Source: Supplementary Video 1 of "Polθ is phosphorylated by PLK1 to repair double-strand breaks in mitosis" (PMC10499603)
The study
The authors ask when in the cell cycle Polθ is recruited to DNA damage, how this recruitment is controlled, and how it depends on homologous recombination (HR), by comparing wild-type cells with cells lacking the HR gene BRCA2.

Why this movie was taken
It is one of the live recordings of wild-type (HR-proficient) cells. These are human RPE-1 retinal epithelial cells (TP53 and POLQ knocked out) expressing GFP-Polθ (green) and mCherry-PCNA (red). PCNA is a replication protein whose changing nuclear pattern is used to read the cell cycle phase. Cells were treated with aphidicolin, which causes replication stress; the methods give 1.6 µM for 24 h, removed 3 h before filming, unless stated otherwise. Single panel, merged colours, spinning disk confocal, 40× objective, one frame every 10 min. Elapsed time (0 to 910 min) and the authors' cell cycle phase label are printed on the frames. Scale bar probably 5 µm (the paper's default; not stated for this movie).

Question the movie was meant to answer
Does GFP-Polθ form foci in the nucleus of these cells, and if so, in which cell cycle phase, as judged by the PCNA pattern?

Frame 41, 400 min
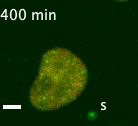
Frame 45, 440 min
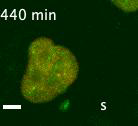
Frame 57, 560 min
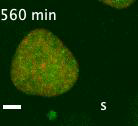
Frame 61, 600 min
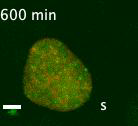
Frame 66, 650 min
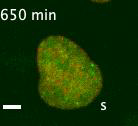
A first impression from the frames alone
Weak but long-lived GFP-Polθ dots in S phase of an HR-proficient cell. Seen: small GFP-Polθ dots rise above a mostly diffuse pool and recur frame after frame at the same nuclear position while the nucleus drifts and bends. The G1 frames show no comparable lasting dot. Inference: a small fraction of Polθ is retained on chromatin during replication even with BRCA2 present, perhaps at stalled forks, post-replicative gaps or breaks left by aphidicolin. Weak, sparse S-phase retention would be easy to miss in a foci count with a fixed threshold. Caveat: the dots are faint, compression mixes the markers, and there is one cell and no damage marker.

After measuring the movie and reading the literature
S-phase Polθ dots are real, already reported
In one normal human cell, small spots of the DNA repair enzyme Polθ appear while the cell copies its DNA, one of them followed for about two hours, and such spots are what the source paper made the movie to show.

Polθ is a repair polymerase. The question is whether it gathers at lasting sites while an HR-proficient cell copies its DNA. First the limits: the movie is one cell, compressed and merged, with no damage marker, no GFP-only control and no untreated movie. The available HR-deficient control did not separate by my track count. Those points bound what follows.

In this one nucleus the dots are real. G1 is smooth, and bright peaks rise from 0.25 per frame in G1 to 3.3 in frames 36-68. I aligned frames by nuclear outline and the red marker only, then linked green peaks. Seven tracks lasted at least three frames in 36-68, none in G1, and 0.12 were expected from displaced positions. The lower-lobe dot was found in 13 of 13 frames, about two hours, and a flank dot in 8 of 9. Against a stronger claim, only two of the seven survive removal of the red-correlated signal, the red channel forms tracks too, the rim dots are brief, and nothing lasting appears in the first 110 minutes labelled S. The lobe holds two close dots, so the longest track may join neighbours.

The other movies are mixed. Video 4, with a mutant Polθ, has three tracks in labelled S and more in G2. Late-S cells in Videos 2 and 6 have none, and an early-S daughter in Video 6 has only a body carried over from G1. With wild-type Polθ that is one of four labelled-S nuclei, counting this one. The BRCA2-lacking cell of Video 3 gives four tracks in labelled S, which by eye coincide with broad blobs and grain.

The source paper reports the finding. This movie's legend is Polθ foci in S phase in wild-type cells, and the text says these foci depend on HR. Figure 1b shows over half of wild-type S cells positive against a few percent in G1/G2, and the reverse without BRCA2. Figure 3h counts foci in PCNA-positive cells after aphidicolin, Extended Data Figs 1 and 2 show them in fixed cells, and Extended Data Fig. 9c measures S foci as small and dim. The first reader's 'even with BRCA2 present' is therefore the wrong way round, and counts do not miss these foci. Whether the dots mark forks, gaps or breaks is untested here, and untreated cells show dots as well.

What is left is a duration for two dots in one nucleus. The paper plots lifetimes for single G1 bodies only. It is a small lead that needs raw channels and more cells.

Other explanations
1) PCNA bleed or compression: for, only 2 of 7 tracks survive red subtraction and red itself forms tracks; against, the main lobe track survives for 12 frames. For the main dot 0.05; for the faint ones 0.3. 2) Texture of a diffuse protein or nucleolar blobs: for, it produces long tracks in Video 3 and G1 correlation 0.45; against, dots here are compact and bright and this cell's G1 gives 0 tracks. About 0.07. 3) Aggregate of exogenous protein: endogenous NeonGreen-Polθ also forms foci after aphidicolin; about 0.05. 4) Neighbouring dots joined by the tracker: two dots lie close in the lobe; about 0.25, and it changes only the duration. 5) A G1 nuclear body carried into S, as in the Video 6 daughter: no G1 dot in this cell; about 0.02.

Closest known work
PMC10499603 (opened, the source) is the nearest: same cells, marker, phase and foci. Left as new: only a duration for single S-phase dots (2 tracks, 1 nucleus); the paper gives durations for G1 bodies (ED Fig. 9d). PMC12657980 (opened, passages): Polθ repairs persistent G1 breaks in S in NHEJ-deficient mouse B cells, by genetics. PMC5087683 (opened, passages): Polθ helps HR-proficient cells survive replication stress; no live foci in the passages read. PMC11541566 (not opened, listing only): aphidicolin-induced POLQ-mediated structural variants after mitotic entry.

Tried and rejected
First registration timed out, replaced in a check. Frame-to-frame correlation rejected as evidence because G1 texture scores too. Red at green dots (mean z 2.6) not taken as co-localisation. The same tracker run on 8 segments of other movies: it finds tracks in Video 4 S and G2, the Video 6 neighbour and BRCA2-/- S and G2, and none in late-S Videos 2 and 6; so track number alone does not identify Polθ foci and does not show HR dependence. Searches for S-phase Polθ focus lifetime found nothing, which is weak evidence of absence.

